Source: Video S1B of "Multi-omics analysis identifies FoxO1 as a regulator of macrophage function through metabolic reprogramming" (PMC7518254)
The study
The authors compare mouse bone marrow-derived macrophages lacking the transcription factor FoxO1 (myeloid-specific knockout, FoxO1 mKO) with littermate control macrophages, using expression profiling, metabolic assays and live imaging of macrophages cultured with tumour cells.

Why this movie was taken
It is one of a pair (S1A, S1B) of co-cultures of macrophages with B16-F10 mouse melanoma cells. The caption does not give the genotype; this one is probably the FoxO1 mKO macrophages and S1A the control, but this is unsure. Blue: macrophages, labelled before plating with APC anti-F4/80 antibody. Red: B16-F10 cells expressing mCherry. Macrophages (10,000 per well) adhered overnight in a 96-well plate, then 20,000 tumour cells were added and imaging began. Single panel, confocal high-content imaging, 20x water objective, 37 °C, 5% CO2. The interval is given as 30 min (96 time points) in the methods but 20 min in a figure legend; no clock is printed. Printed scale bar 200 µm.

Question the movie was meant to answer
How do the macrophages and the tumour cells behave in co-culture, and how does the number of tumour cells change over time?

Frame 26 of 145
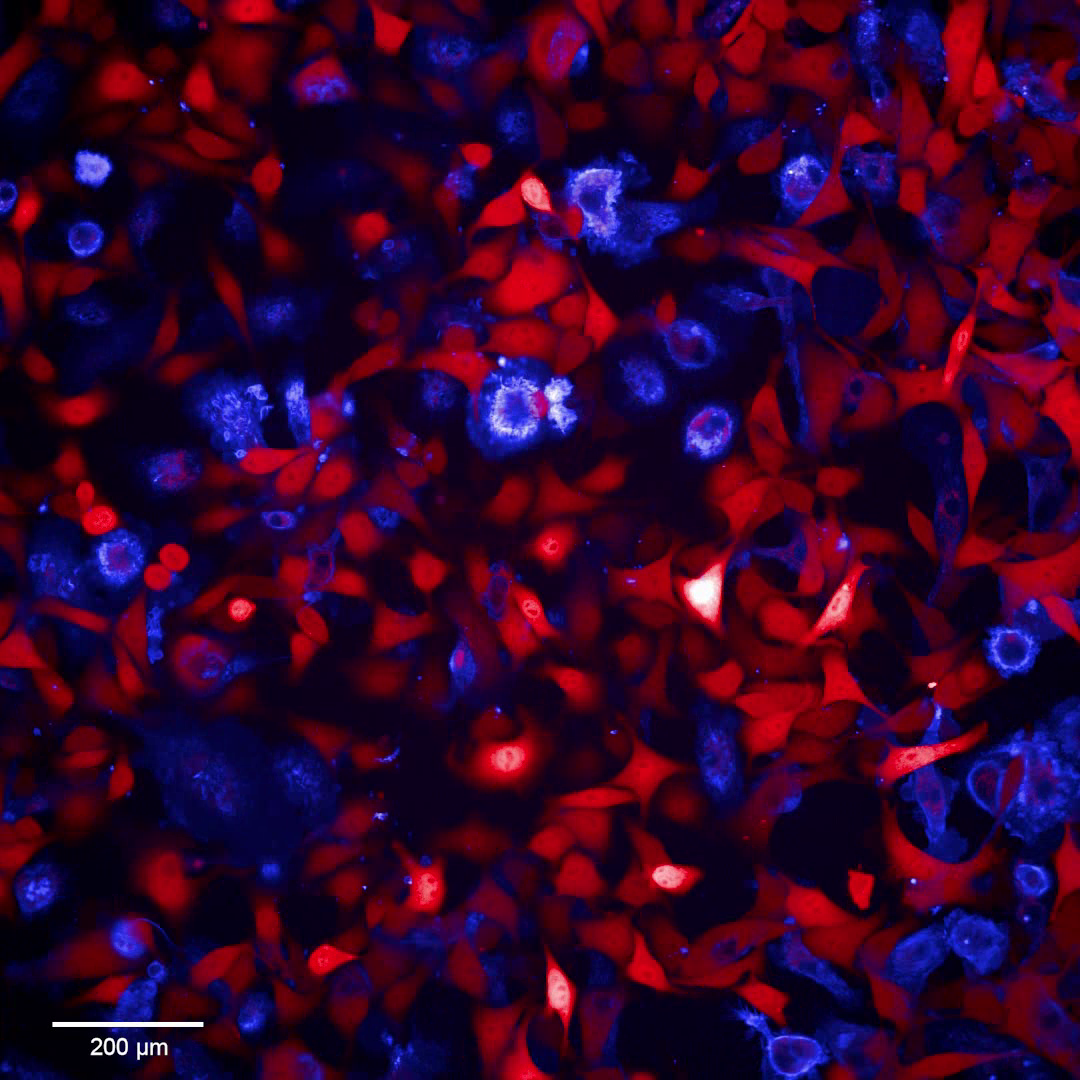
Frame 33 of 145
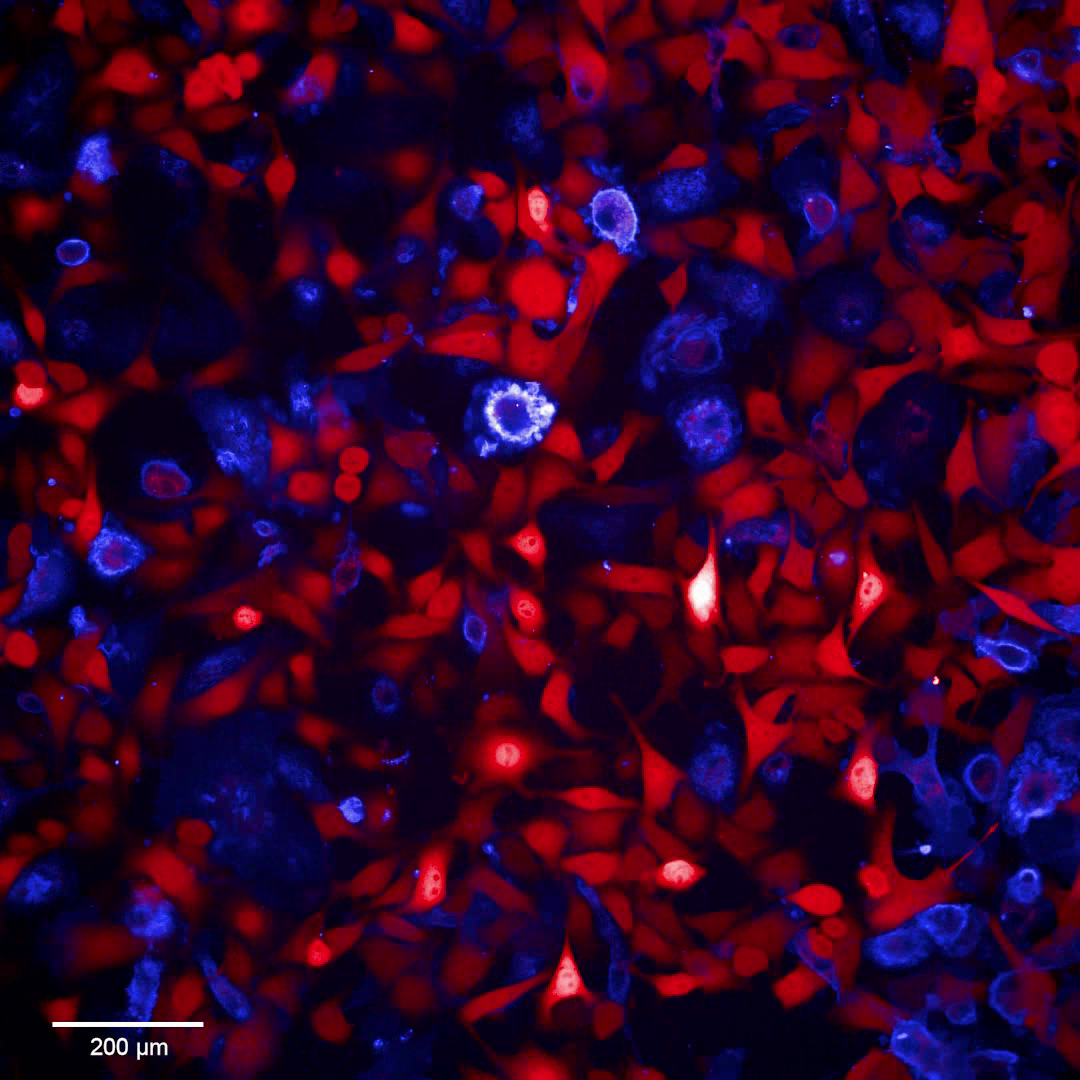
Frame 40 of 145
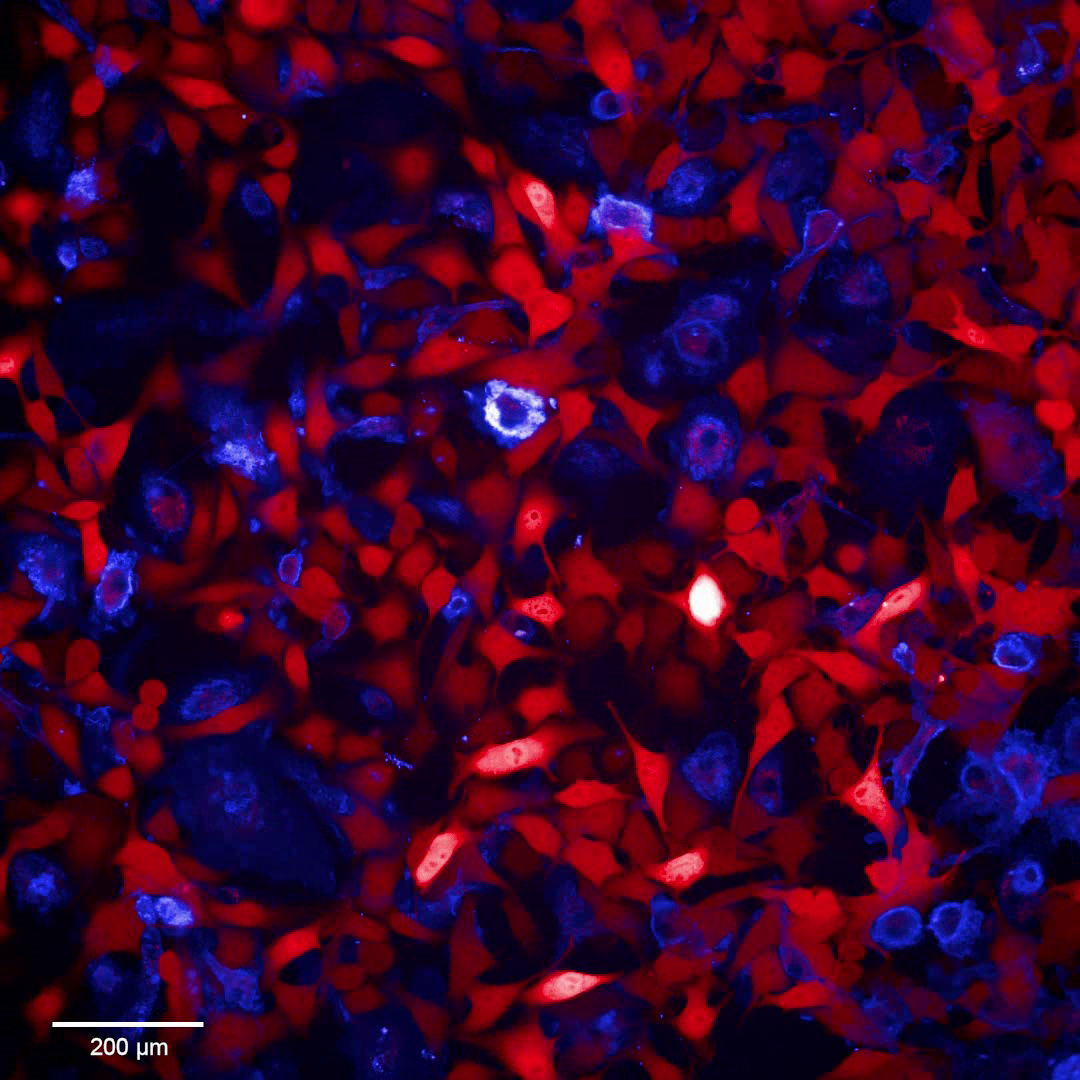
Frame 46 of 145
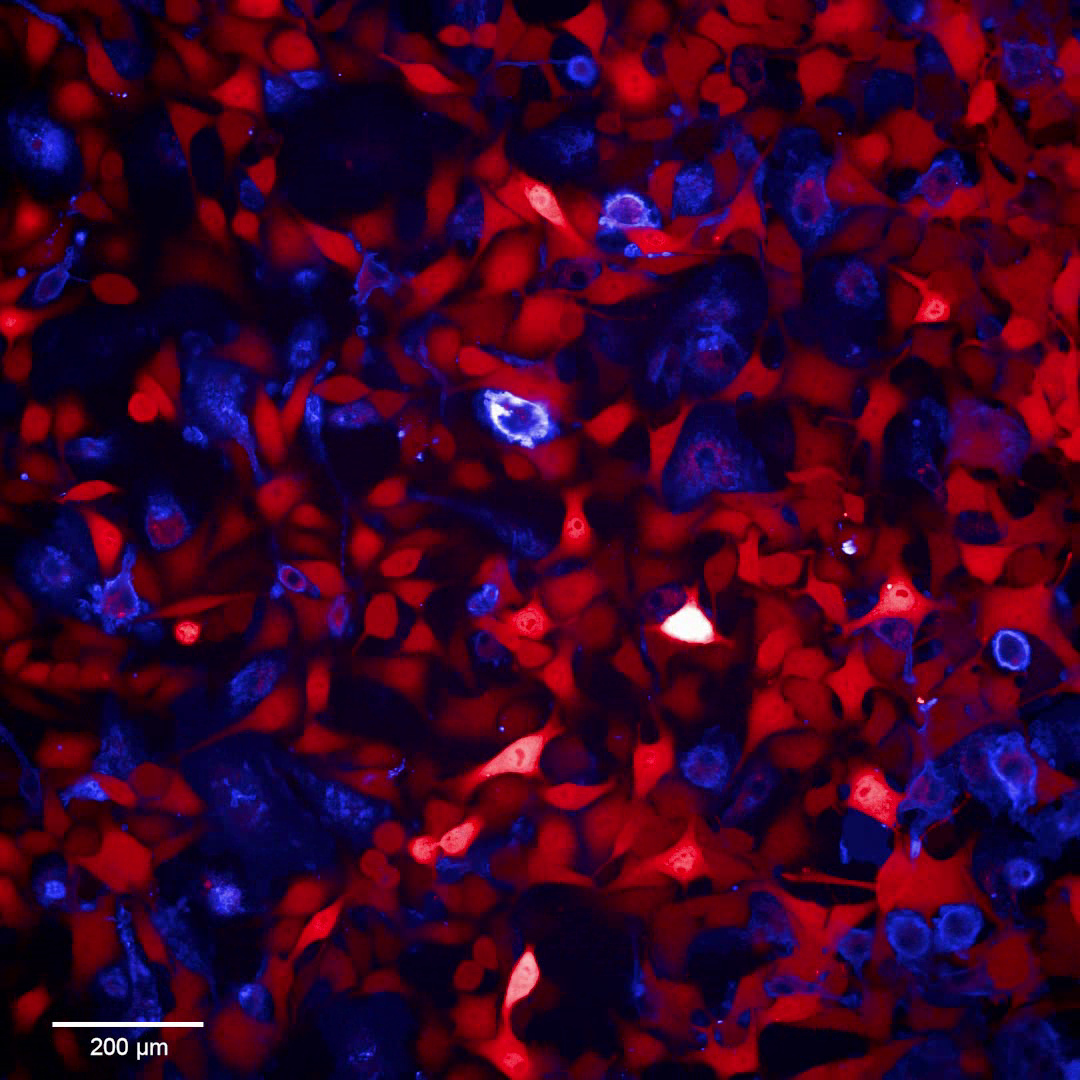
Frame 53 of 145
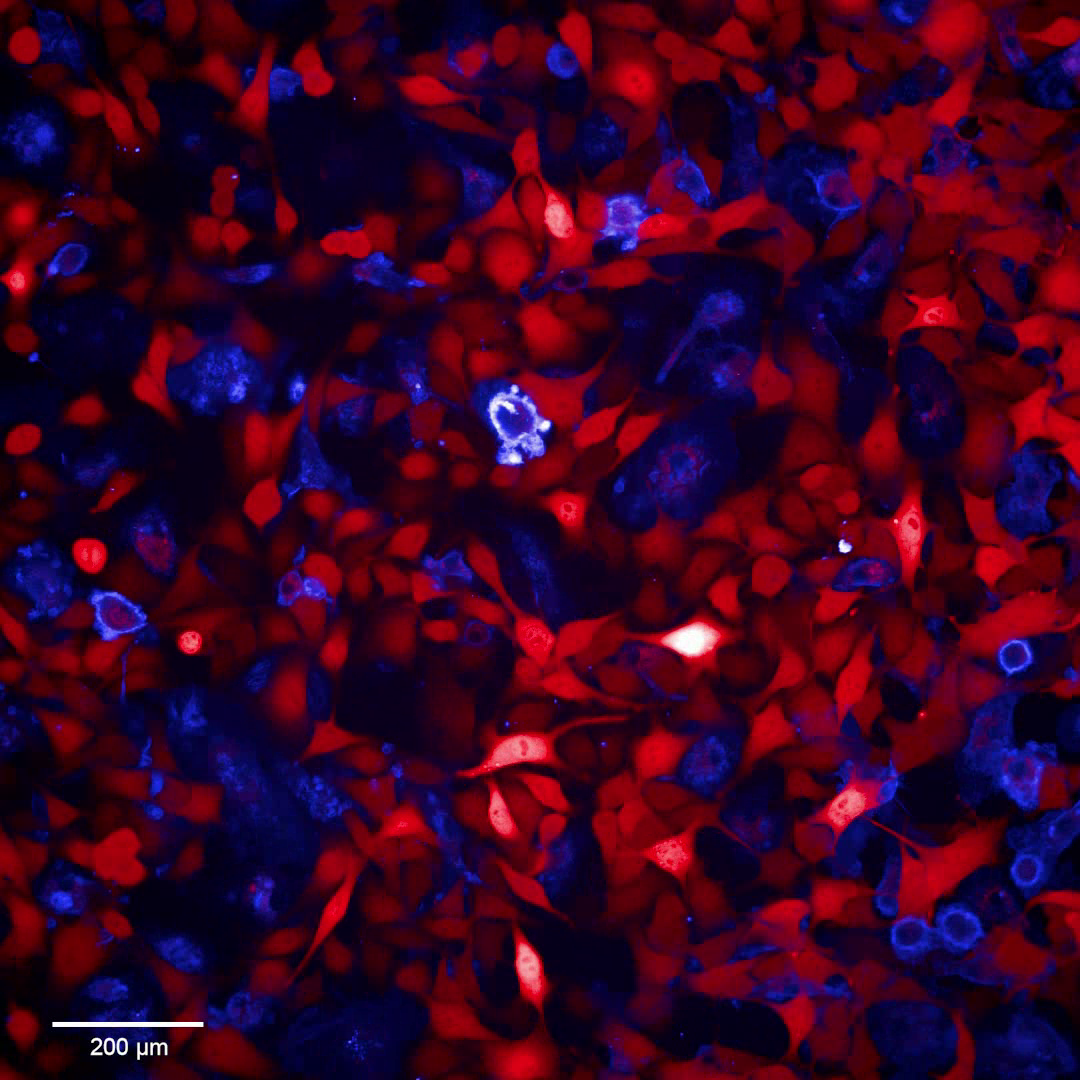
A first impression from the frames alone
Several of the most mCherry-rich melanoma cells seem to stay undivided while neighbouring lineages cycle. The notes followed two undivided bright cells. The sampled frames suggest two more. The lower-right cell can be followed as one large cell with a prominent dark-spotted nucleus from about frame 25-33 to 143, and the upper-centre cell as one body from about frame 26 until it becomes small and irregular near the end. That is longer than the 30 to 38 imaging intervals measured between divisions in followed lineages. Other bright cells, such as the speckled pair right of centre, do divide, so brightness alone does not block mitosis. I infer a slow, arrested, senescent or polyploid subset. Stable mCherry would build up in a cell that stops diluting it by division, so brightness may be a result of arrest. Identity between sampled frames is uncertain for the two new cells, and dim cells are harder to follow, so the link to brightness may be selection bias.

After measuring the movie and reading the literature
Some bright melanoma cells stay undivided throughout filming
Four of ten bright melanoma cells that could be followed were not seen to divide during about 27 hours of film, while the other six divided, so brightness alone does not mark cells that have stopped dividing.

What cannot be tested comes first. The films carry no DNA, cell-cycle or senescence marker, no tumour-only movie is supplied, and the brightest cell is saturated. Arrest, polyploidy, a macrophage effect and mCherry build-up are therefore untested. The one comparison that could be run, bright against dim cells, is inconclusive.

The observation itself holds. The file has 82 distinct images, about 20 min apart judging by the matching panels of Fig. 3c. Four of ten followed bright cells show no division: the brightest and the below-centre cell from first image to last, the upper-centre cell until its shape breaks up in the last four images, and the lower-right cell securely from about image 4. Six of the ten divide, one line twice. In the partner film S1A, four of seven readable bright cells also show no division, one of them blurred, and three divide. S2 was not a usable test.

Several measurements weaken the reading. Starting brightness did not separate dividing from undivided bright cells (p=0.48). Eight dim cells divided, one was ambiguous and nine of eighteen could not be judged. Within S1B the bright-dim difference gives p=0.09, or 0.30 with the ambiguous cell; pooling S1A gives 0.03 or 0.19 but lacks S1A dim controls. Six complete cycles took 30-48 steps, yet one dim cell divided only at image 54 and one bright S1A cell apparently at 76, so a 77-81 step wait need not mean arrest. Clear growth was measured in three of eight undivided cells; others fluctuated. One three-way division was seen, but in a cell outside the bright group.

I judge a prolonged slow or non-dividing state most likely at about 45%, with a long tail of ordinary cycle times close behind at about 35%. Stable differences in lentiviral expression may account for the brightness.

In the passages and figures I opened (Figs 3, 6, S3), the paper gives tumour counts and does not mention these cells. S2, S6 and S7 were not opened. Fig. 3c suggests this movie is the control. Spontaneously slow-cycling cells are known (PMC6433297), as are giant non-dividing cancer cells (PMC10380821). What remains new is a small sighting in this melanoma co-culture. Blinded tracking of bright and dim cells with a cycle reporter and DNA dye, with and without macrophages, would decide it.

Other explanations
1. Long tail of ordinary cycle times: about 35%. For: 30-48 steps in complete intervals, waits of 54 and apparently 76 steps before division, film covers under two slow cycles. Against: several cells in each film reach the end undivided.
2. Light damage in mCherry-rich cells (100% excitation power): about 10%. Against: equally bright neighbours divide, E's line twice. Not excluded for A.
3. Arrest by macrophage contact: about 5%. C and D lie beside macrophages, but B and most S1A cases do not stay in contact. Not testable without tumour-only film.
4. Missed divisions or identity swaps accounting for the pattern as a whole: about 5%. Unlikely for A and B; more possible for early C, late D and blurred s7.
Separate question, origin of brightness: stable differences in lentiviral mCherry expression (line made by lentivirus and puromycin selection) are at least as likely as lack of dilution, because many bright cells divide. Selection bias toward easily followed bright cells is not excluded.
Duplicate-frame artefact: rejected, duplicates were removed and divisions are visible in the same films.

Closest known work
Nearest opened: PMC6433297 (passages), spontaneously slow-cycling cells in unperturbed human cultures, passing through a low-CDK2, high-p21 noncycling period. Same: a slow minority beside cycling cells by time-lapse. Differs: human cells, measured cycle markers, no mCherry link. It cites Roesch 2010 on slow-cycling melanoma cells (not opened).
PMC10380821 (passages): tumour lines typically contain polyploid/senescent giant cells. Differs: a review; ploidy was not measured here.
PMC3229972 (passages): senescent cells hold more total protein. Differs: fibroblasts and total-protein dye.
Abstracts only: PMC8703172, PMC5608403 (spontaneous quiescence), PMC7067802 (interferon-linked cancer senescence).
Left as new: only the sighting in B16-F10 mCherry co-culture and a possible, unproven link to brightness. Searches found no direct match, but covered titles and abstracts only.

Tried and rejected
Dim-cell tracking: many tracks jumped, several to bright neighbours, so only visible divisions were counted and no undivided fraction for dim cells is claimed. Brightness over time as a test of accumulation: rejected, display saturates and focus shifts. Brightness rank inside the S1B bright cohort: no separation (p=0.48); first-frame values also depend on focus and cohort choice was by hand. Growth as a shared trait: not supported, clear in 3 of 8. Polyploidy from the three-way division: not transferable to the four cells. First report's statement that the four exceed the longest cycle 1.6-fold: holds only against six complete intervals, and is weakened by s8. Absolute sizes: not used; the printed bar looks doubtful for a 20x field. Judgements of division were mine and not blinded.

